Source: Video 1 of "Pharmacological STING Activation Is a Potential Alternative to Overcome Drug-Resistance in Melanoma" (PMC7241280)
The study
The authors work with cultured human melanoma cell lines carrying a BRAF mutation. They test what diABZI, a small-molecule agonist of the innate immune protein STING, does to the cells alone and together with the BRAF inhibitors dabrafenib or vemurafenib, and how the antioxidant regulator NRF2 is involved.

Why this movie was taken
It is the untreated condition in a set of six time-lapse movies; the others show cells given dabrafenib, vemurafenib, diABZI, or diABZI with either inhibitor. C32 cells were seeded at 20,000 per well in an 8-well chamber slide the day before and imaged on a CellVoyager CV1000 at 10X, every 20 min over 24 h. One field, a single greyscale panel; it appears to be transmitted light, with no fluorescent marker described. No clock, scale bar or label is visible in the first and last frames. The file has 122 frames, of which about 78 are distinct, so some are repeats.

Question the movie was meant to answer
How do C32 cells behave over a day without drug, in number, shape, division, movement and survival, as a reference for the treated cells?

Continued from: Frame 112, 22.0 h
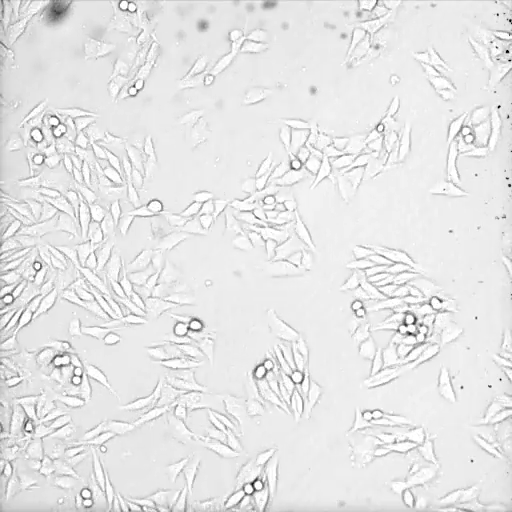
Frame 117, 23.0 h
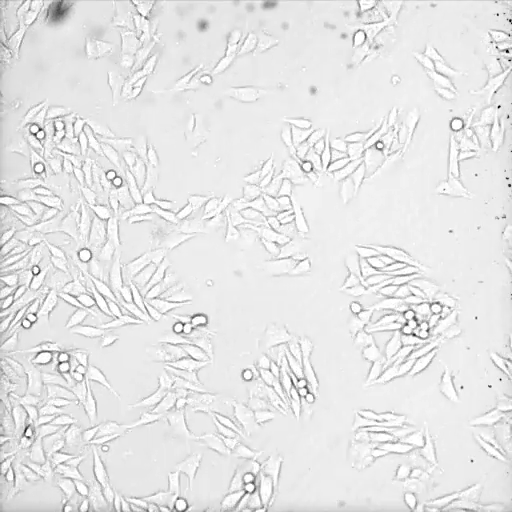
The untreated C32 cells are still in their mitotic wave near the end of the day, with at least six dividing. The large left-centre cell is paired by 22.4 h, and its daughters are flat by 23.0 h, extending the bridge between islands. A far upper-left cell is also paired by 22.4 h, a left-margin cell by 22.6 h and a second upper-left cell by 23.0 h.

In the oval island, the large new sphere splits by 22.6 h, while the older pair beside it, born by 16.3 h, changes outline without spreading. The lower-central sphere is two by 22.4 h; the third sphere there at 23.0 h is probably a neighbour, still a bright spindle at 22.6 h, that has since rounded.

Entry continues: new spheres stand in the left-hand sheet, right-hand group and bottom edge.

The top-edge and arch pairs re-adhere, while the bottom-centre pair and the large right-hand core cluster stay round. The lower-left dark-rimmed doublet separates into two clear spheres by 22.4 h, so its cytokinesis had not failed, yet neither daughter has spread more than seven hours after birth. The old bottom-left body remains compact, consistent with death, still rare beside division.

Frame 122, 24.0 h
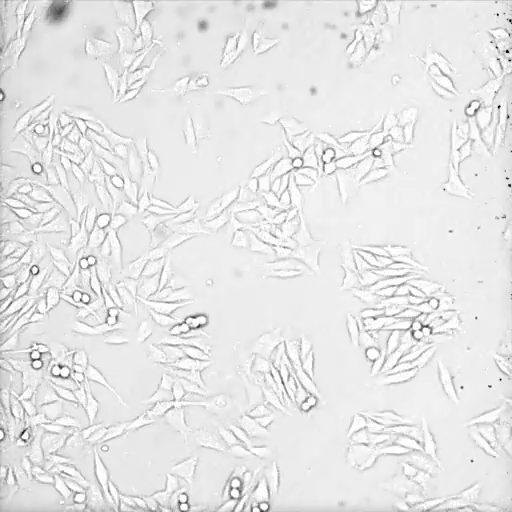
The untreated C32 culture ends the day still in its mitotic wave, with at least eight cells dividing in this last hour. The right-hand sphere and the top-edge cell are paired by 23.4 h, and the latter's daughters are flat by 24.0 h. In the left-hand sheet, the large sphere and a spindle that was only rounding at 23.4 h are paired by 23.8 h, and a third follows by 24.0 h, as do a lower-left cell and one in the central upper branch. A cell at the bottom edge is also two by the end.

At the tip of the lower-central island, the three spheres reduce to a dark-rimmed doublet as one cell flattens, with no further division there. Most of the large right-hand core cluster has flattened, so those daughters were slow but viable. By contrast, the oval island's older pair, born by 16.3 h, still shows little sign of spreading.

New rounding in the left-hand sheet and large right-hand island shows that entry continues. The bottom-left and central right-arm bodies stay compact, probably dead. The drug-free reference is thus sustained division, re-adhesion at very uneven rates and island merging, with rare death; BRAF–ERK drive is the presumed, unmeasured cause.

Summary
The untreated C32 cells form a proliferating, adherent culture. A flattened cell loosens its adhesions, rounds up, divides into two spheres, and its daughters re-adhere beside their neighbours. At 0 h, spindle-shaped and polygonal cells lie in loose islands with few round cells. Single divisions appear by 0.2 h and near 3.6 h, and division becomes widespread by 8.7 h. Round bodies average about 3 per frame in the first 6 h, 31 to 39 between 12 and 20 h, and about 25 in the last 4 h, so division peaks late and is still active at the end. Rounding to cleavage can take under 40 min, though some cells hold for an hour or more. Most daughters followed flatten within about an hour or two, but a few pairs stay round for many hours. Islands enlarge through division, spreading and contact between moving cells, and by 24 h left-hand and central groups are bridged. A few bodies fragment or stay compact, probably dead, and at least two of these were already present at 0 h. Persistent BRAF–ERK signalling is the known driver of proliferation in such melanomas, but this movie measures no signalling.

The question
Without drug, C32 cells multiply, keep mostly spindle or polygonal shapes between divisions, move mainly by local rearrangement, and survive well. The movie answers clearly for shape, division and general survival: compare 0 h with 11.9, 15.9, 19.2 and 24.0 h, where round pairs recur among flat cells and the culture becomes denser. It answers partly for number, movement and death, because total cells were not counted or all tracked, some cross the field edge, and no death marker was used. With one new image about every 20 min, short durations are approximate. Bright round cells, even ones that stay round for hours, are common in this healthy culture, so rounding alone cannot signal toxicity in treated movies. One field cannot show variability or drug effects.

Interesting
Division is sparse early, then rises about tenfold after about 10 h. The dabrafenib companion movie shows round bodies rising at the same time, so shared handling, such as seeding or a medium change that partly synchronises cycles, is a better guess than BRAF drive alone. I am confident of the rise, but not its cause. FUCCI reporters, several fields and varied seeding times would test it.

Some rounded cells stay round far longer than a mitosis. The upper-left and right-hand cells do so for about five hours or more without visible division, then spread by about 10.5 h and 11.9 h. Several daughter pairs also fail to spread after cleavage: one lower-central pair born by 8.1 h is still round at 17.3 h, a core pair born by 12.1 h until about 18 h, and an oval-island pair born by 16.3 h to the end. Perching on crowded neighbours, slow adhesion or a faulty division could explain this. In epithelial cells, Rap1 controls spreading after mitosis (PMC5505699). I am confident of the delay, but unsure of the mechanism. Histone-fluorescent imaging with an adhesion marker would separate these.

A dark, compact body in the bottom-left group persists all day. At 19.6 h a cell rounds with this body inside its outline and then divides, one daughter keeping the body. The host may have engulfed dead remains, or simply rounded above them. I am confident that the host divided, but not that the body was internal; optical sections with a membrane dye would decide.

Cells in the large right-hand island become more parallel up to about 12 h, then lose some of that order as rounded cells gather in its core. Contact guidance, crowding or cadherin adhesion may align them; the mechanism is a guess.

